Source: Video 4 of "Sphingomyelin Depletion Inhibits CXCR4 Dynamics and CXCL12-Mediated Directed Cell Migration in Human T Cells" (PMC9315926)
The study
The authors treat human T cells with bacterial sphingomyelinase (bSMase), an enzyme that converts membrane sphingomyelins to ceramides, and test how this affects CXCR4 and responses to its ligand CXCL12.

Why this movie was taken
It is the bSMase-treated member of a pair; Video 3 shows untreated cells. The cells are T cell blasts (human blood mononuclear cells activated for a week with IL-2 and PHA), on a fibronectin-coated Ibidi chemotaxis slide. Single panel, phase contrast, 10x objective, no fluorescent marker. Coloured lines are trajectories of selected cells, tracked in ImageJ/Fiji and overlaid; the meaning of individual colours is not stated. The video legend places the CXCL12 gradient "on top", while the methods put 50 nM CXCL12 in the right reservoir, so its direction in the frame is uncertain. Methods: one image every 2 min over 20 h; the file has 181 frames, so the span shown is unsure. Playback 15 frames/s. No clock or scale bar.

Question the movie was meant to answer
How do bSMase-treated T cell blasts move in a CXCL12 gradient?

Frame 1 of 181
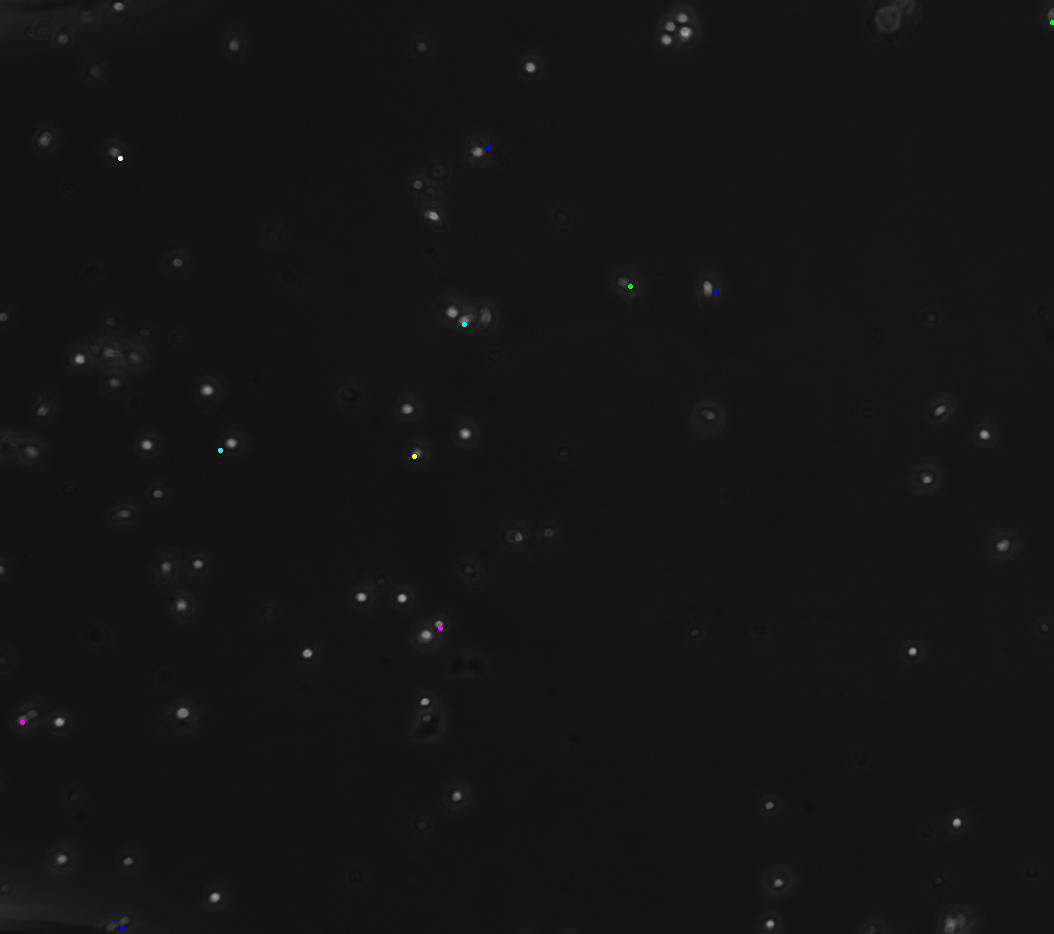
These are human T cell blasts, lymphocytes pushed into growth by a week of PHA and IL-2, settled on fibronectin, which they can grip through β1 integrins such as VLA-4 and VLA-5. In T cells generally, CXCL12 binds CXCR4, a Gi-coupled receptor whose signals through PI3K and Rac drive actin assembly at a leading edge, while RhoA and myosin contract the rear uropod. A cell that senses more ligand on one side can bias its crawling that way. Here bSMase has cut the phosphocholine headgroup from outer-leaflet sphingomyelin, leaving ceramide. This changes the membrane around CXCR4, and the experiment asks whether these cells still move and orient in the gradient, whose direction in this frame is uncertain.

At the start, most cells are compact, round and phase-bright, so they are probably only weakly spread. A few are slightly elongated, perhaps already polarised, though a still image cannot show that they are crawling. Most sit alone, while some touch in small groups, including a cluster of four, as activated T cells often do through LFA-1 and ICAM-1. The tracked cells carry only starting dots, so neither speed nor direction can be judged yet.

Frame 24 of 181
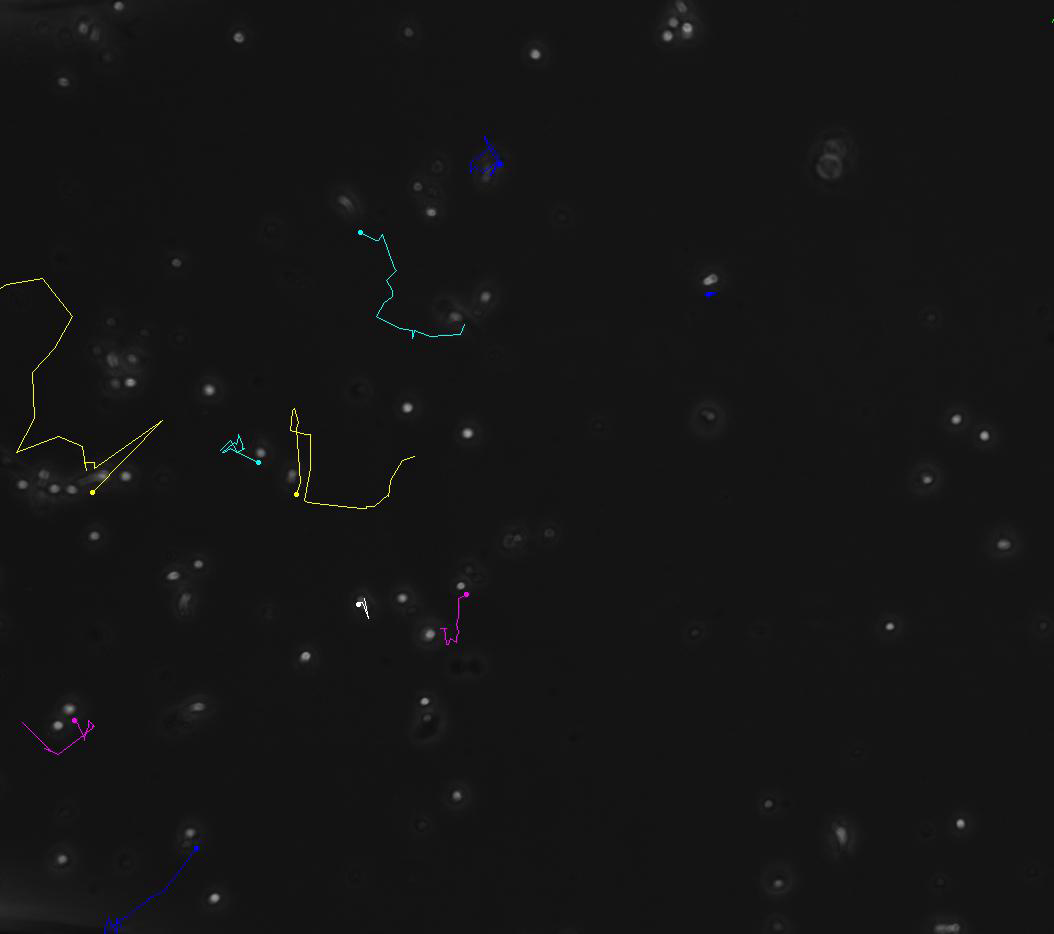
Treatment with bSMase has left a subset of these T cells able to crawl, so the actin and myosin machinery that drives migration still works in them. One cell leaves its small group and travels several cell lengths, stretched along its path, while another heads away, turns and then doubles back. A third reverses early, then runs out of view. Stationary neighbours argue against bulk flow or stage drift, so the paths probably reflect adhesion, front extension and rear retraction.

Motility is uneven: many round cells barely move, some tracked cells jitter in place, and one near the lower edge lingers before running. That fits stop-and-go crawling, with polarity lost and rebuilt. The travelling cells take different directions, so no shared bias is visible yet, but the sample is small and the gradient direction uncertain. CXCL12 could be stimulating undirected movement, or the blasts may be crawling spontaneously on fibronectin. At the crowded left-hand group, a faint, elongated cell darts out at frames 22–23 and is back beside the crowd at frame 24, with compact round cells at its ends; a round neighbour that had been still appears to shift with it. The faint cell is probably dragging passengers through adhesive contacts.

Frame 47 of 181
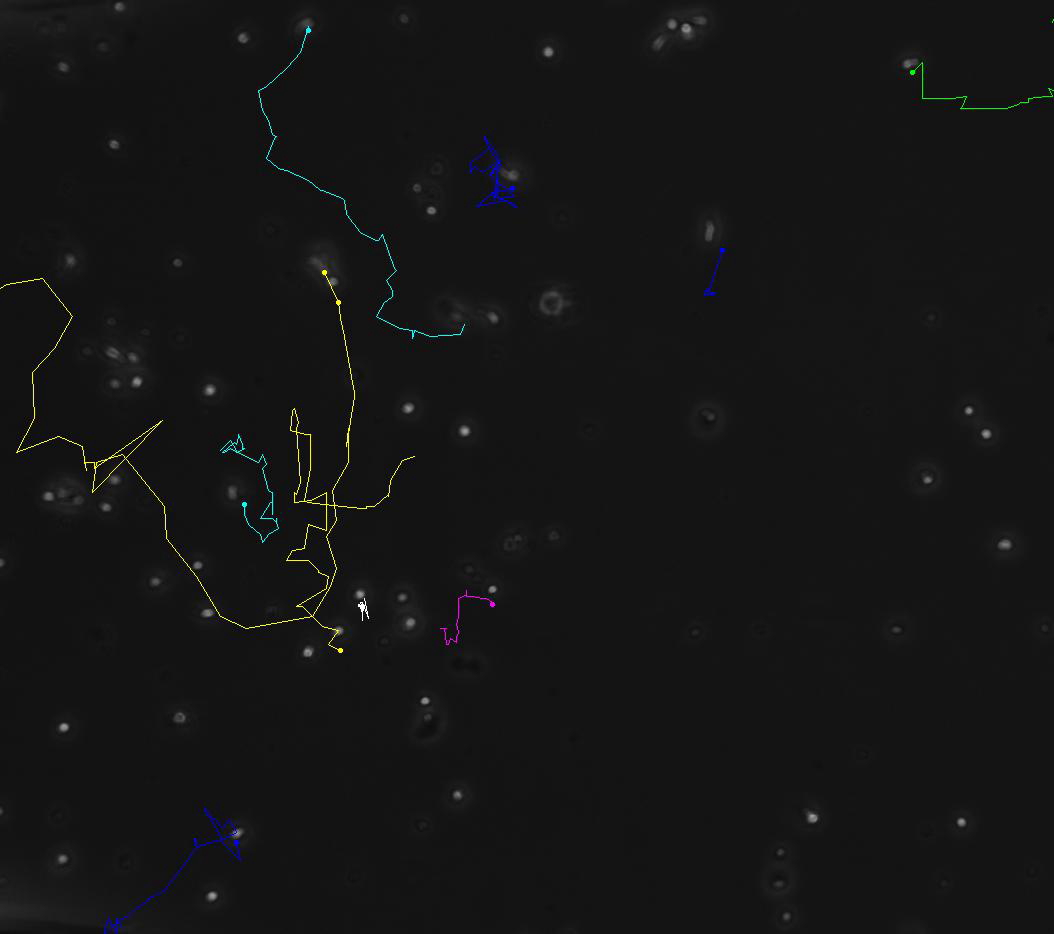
The treated blasts now show longer, more persistent runs, so some can hold a front and rear together well beyond a brief lunge. The cell that left the left-hand crowd sweeps down, turns and then runs straight toward the top, its faint, broad part leading a compact round body, covering most of its distance after frame 24. The earlier long-distance traveller also continues upward, with only small zigzags. Such turning without stopping probably means that Rac-driven protrusion is re-aimed while myosin still contracts the rear.

A cell right of centre that had rested since the start stretches and sets off upward after frame 42, shortly after a blurred, probably floating pair has drifted beside it, so resting cells are not all incapable of crawling. These three runs point toward the side where the legend places CXCL12, but a shared bias remains unproven: another cell works its way downward past them, and a newcomer crawls leftward from the right edge. Where the runner's path crosses the downward one, the two keep distinct forms and are probably not exchanged. Elsewhere, tracked cells still jitter, including the lower one that had run earlier. Movement therefore depends on each cell's changing polarity and adhesion, and the treatment has not given all cells one behaviour.

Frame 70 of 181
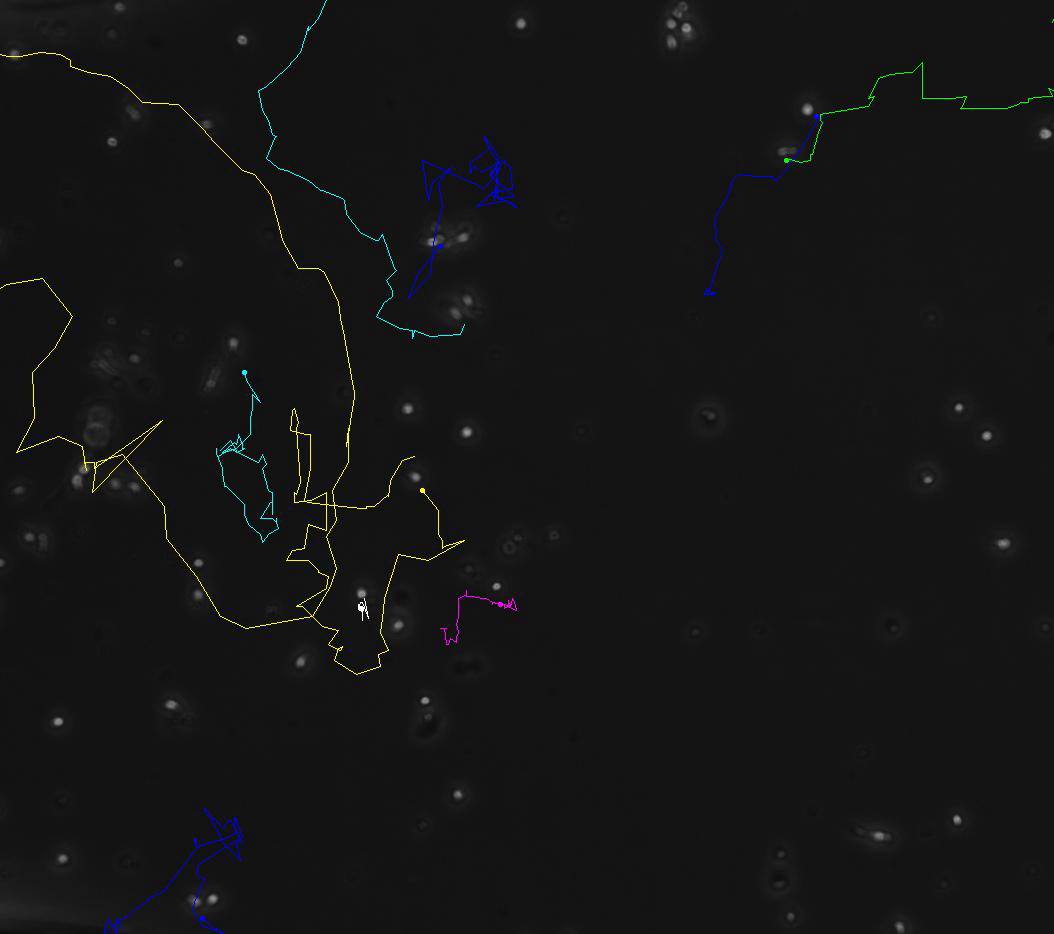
The treated blasts keep rebuilding their polarity instead of settling on one heading. The straight runner curves away from its upward course and leaves at the left, still a faint, broad region ahead of a bright compact one. The bright part stays round, matches resting neighbours in size and follows at a changing distance, so one cell towing another now seems likelier than a front and its own uropod. The cell that had gone down makes a U-turn and works back near its starting point. Another closes a loop, pauses, then heads upward, and the long-jittering central cell breaks loose. These shifts suggest the actin front can be lost and re-formed, with CXCL12 not imposing a lasting direction so far.

At the right, the cell that had begun climbing meets the newcomer at frames 65–67. They probably pass: a compact bright cell emerges above and a dimmer two-lobed one below, as before contact. The climber then rounds up and stops within a few frames, while the newcomer carries on downward. The blurred pair has drifted on to the left, more likely a tumbling floating doublet than a division. It qualifies my earlier argument against flow: loosely attached cells could still drift, although the opposing paths do not fit flow alone.

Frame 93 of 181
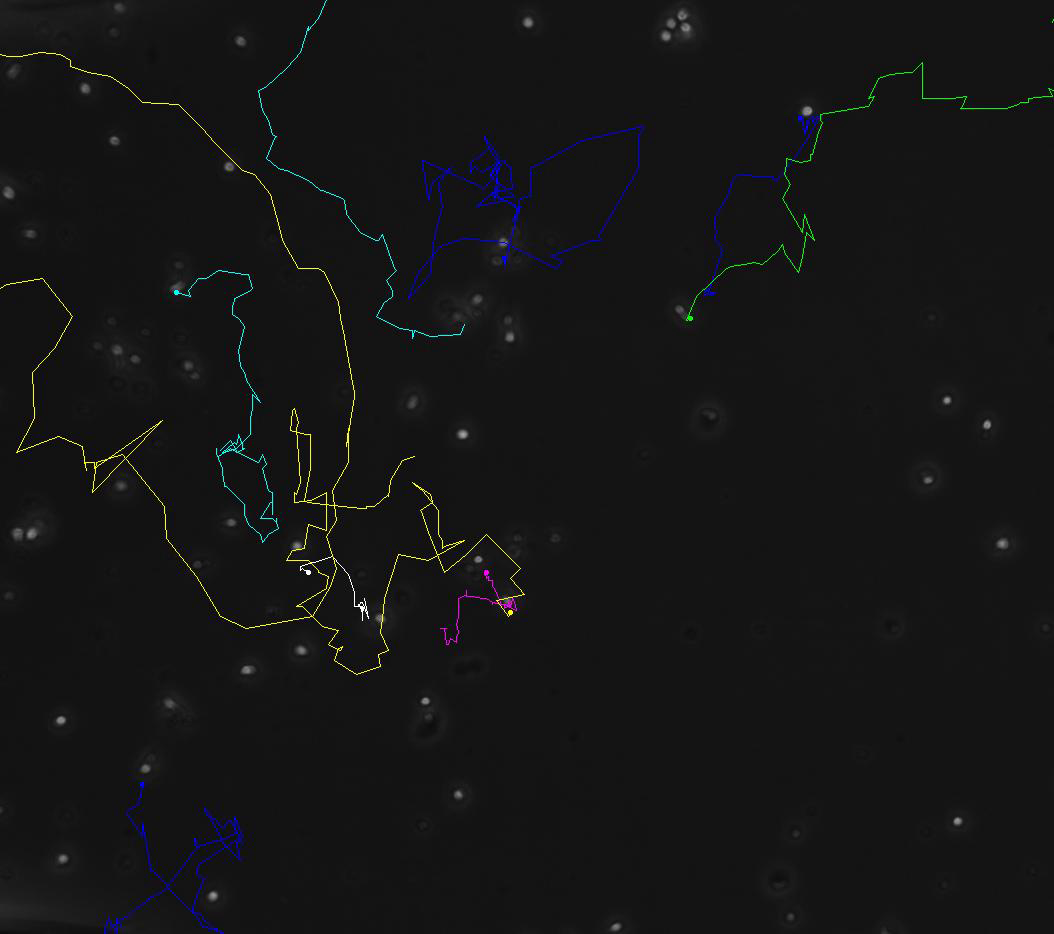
Some treated blasts now move while attached to others. The central cell that broke loose travels with a small group, which swings right, climbs, then loops back near its starting area, stretching into a row before bunching again. One crawling cell may be towing the rest through LFA-1–ICAM-1 contacts, with pulls from different members changing the heading. Drift of a loosely attached clump is possible, but another cluster near the top stays in place, which argues against uniform flow.

Resting is also reversible: the cell that had jittered above the lower group runs up and left after frame 81, then slows, probably as a front and rear re-form. The lower-left cell climbs and the looping left-hand cell goes up before turning left, while the newcomer from the right works downward and the U-turning cell reverses down and right again. Motility persists, but these opposing paths still show no common heading attributable to CXCL12; without untreated cells here, that cannot be blamed on bSMase.

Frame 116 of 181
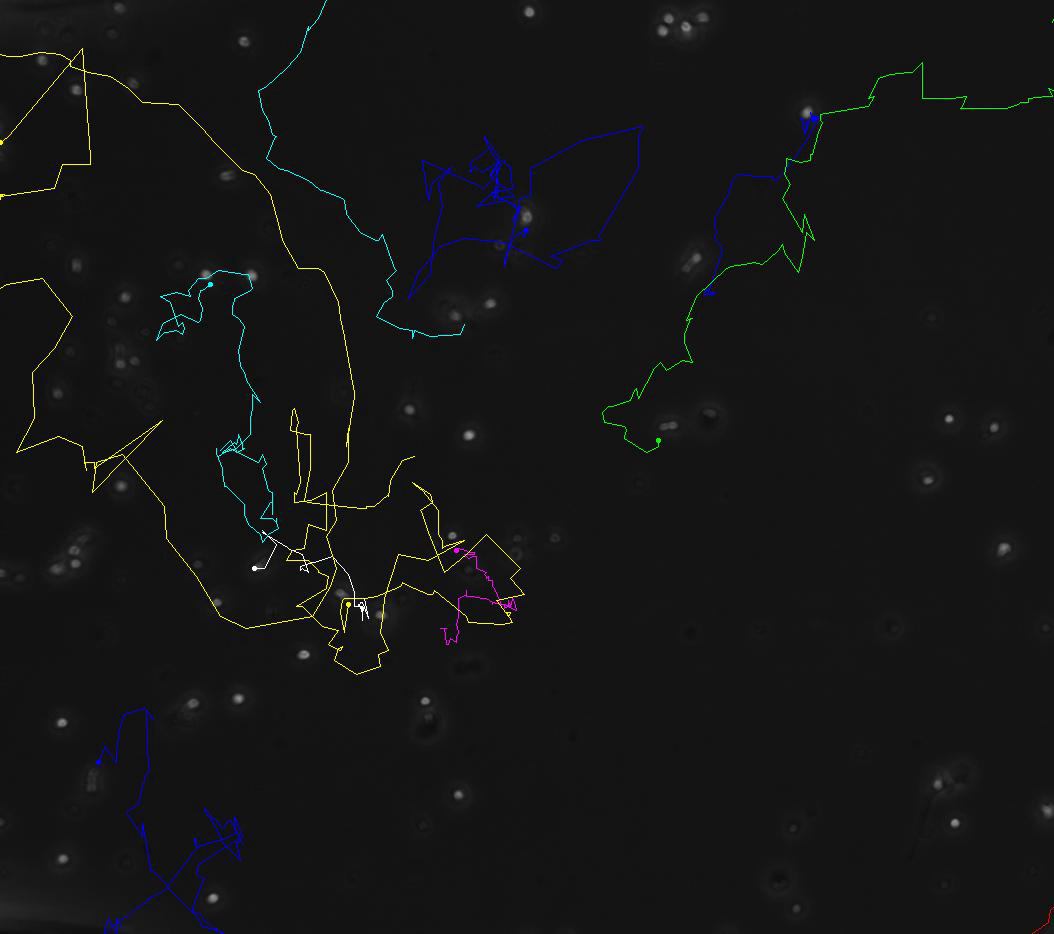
Several treated blasts now run and then turn back, so they can stay polarised for a while but do not hold a heading. The U-turning cell runs left from the lower group, then stalls close to an earlier stretch of its own path. The newcomer from the right continues down and left, then hooks back right after about frame 108. The looping left-hand cell dips and returns, while the lower-left cell rounds the top of its climb and heads down. Rac-driven fronts are probably collapsing and re-forming at new sites, faster than any CXCL12 bias can accumulate. A weak or fading gradient, or receptor desensitisation, would look the same.

Pausing continues too: the cell that left the lower group stops for some frames before moving again, and the central travelling group barely shifts. One member of the otherwise stationary top cluster swings aside by the end, so its cell–cell adhesion is probably reversible. Fast movers persist: a faint, broad cell with round companions enters from the left edge at about frame 110, runs right and then sharply upward, matching a new left-edge track whose long steps are therefore partly real, and an untracked faint group travels from the centre up and to the right. Spread cells carrying or meeting others seem to make the longest steps.

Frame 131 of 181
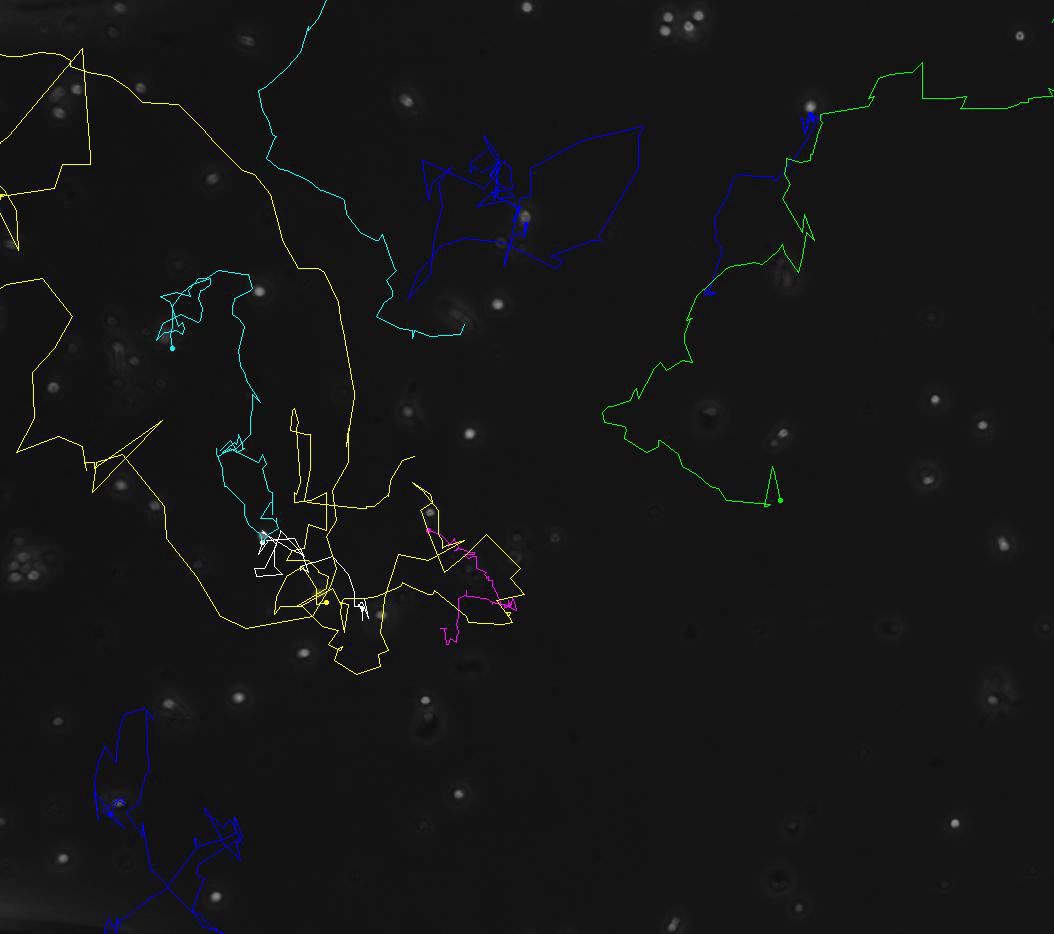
The treated blasts remain motile, but several now search locally and go back over ground they had already covered. The looping left-hand cell retraces its path leftward and then heads down. The lower-left cell also descends, almost closing a loop. The U-turning cell makes a short trip left and returns, while the cell that left the lower group comes back up and then jitters. Their polarity probably reverses often, although contact or uneven adhesion could also turn them.

The newcomer from the right is more persistent, running right and down for about ten frames after its hook. Its polarity can therefore outlast a quick collapse, which weakens my earlier idea that turning is too fast for bias to build up. From about frame 127 its two-lobed body turns and climbs, and keeps climbing to frame 131; only the plotted path drops back, so that dip is a tracking error. These headings agree on neither candidate gradient direction.

An untracked clump near the left edge shifts left as a unit, then nearly stops. Coordinated crawling or drift of a loosely attached cluster could explain this.

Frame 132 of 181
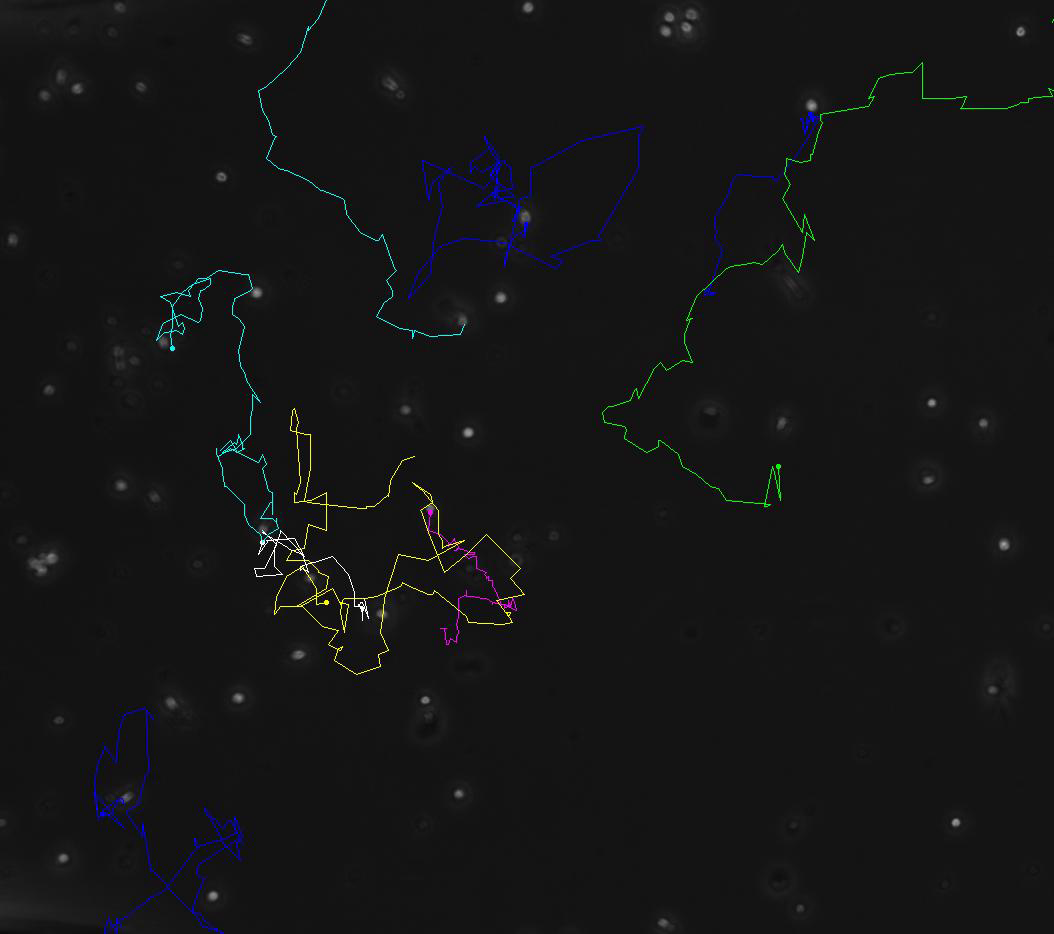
The treated blasts keep the same uneven motility over this single step, with no new shared heading. An untracked, elongated cell near the top shifts about two cell lengths along its own long axis, as expected if a front is pulling a polarised body, while most round cells barely move. The left-edge clump moves slightly right and looks tighter and brighter; for so quick a change, a loosely attached aggregate tilting or tumbling seems likelier than coordinated contraction, and focus may contribute.

The straight runner's path and the jumping left-edge track disappear together. This reflects the end of tracking, probably at the field edge, not cell death or arrest. It also suggests that my "new" left-edge track continued the runner's track, either because the same faint cell came back into view or because another was substituted. The newcomer keeps climbing ahead of its marker, which only now moves back up toward it, so its upward heading is real and its front is still holding.

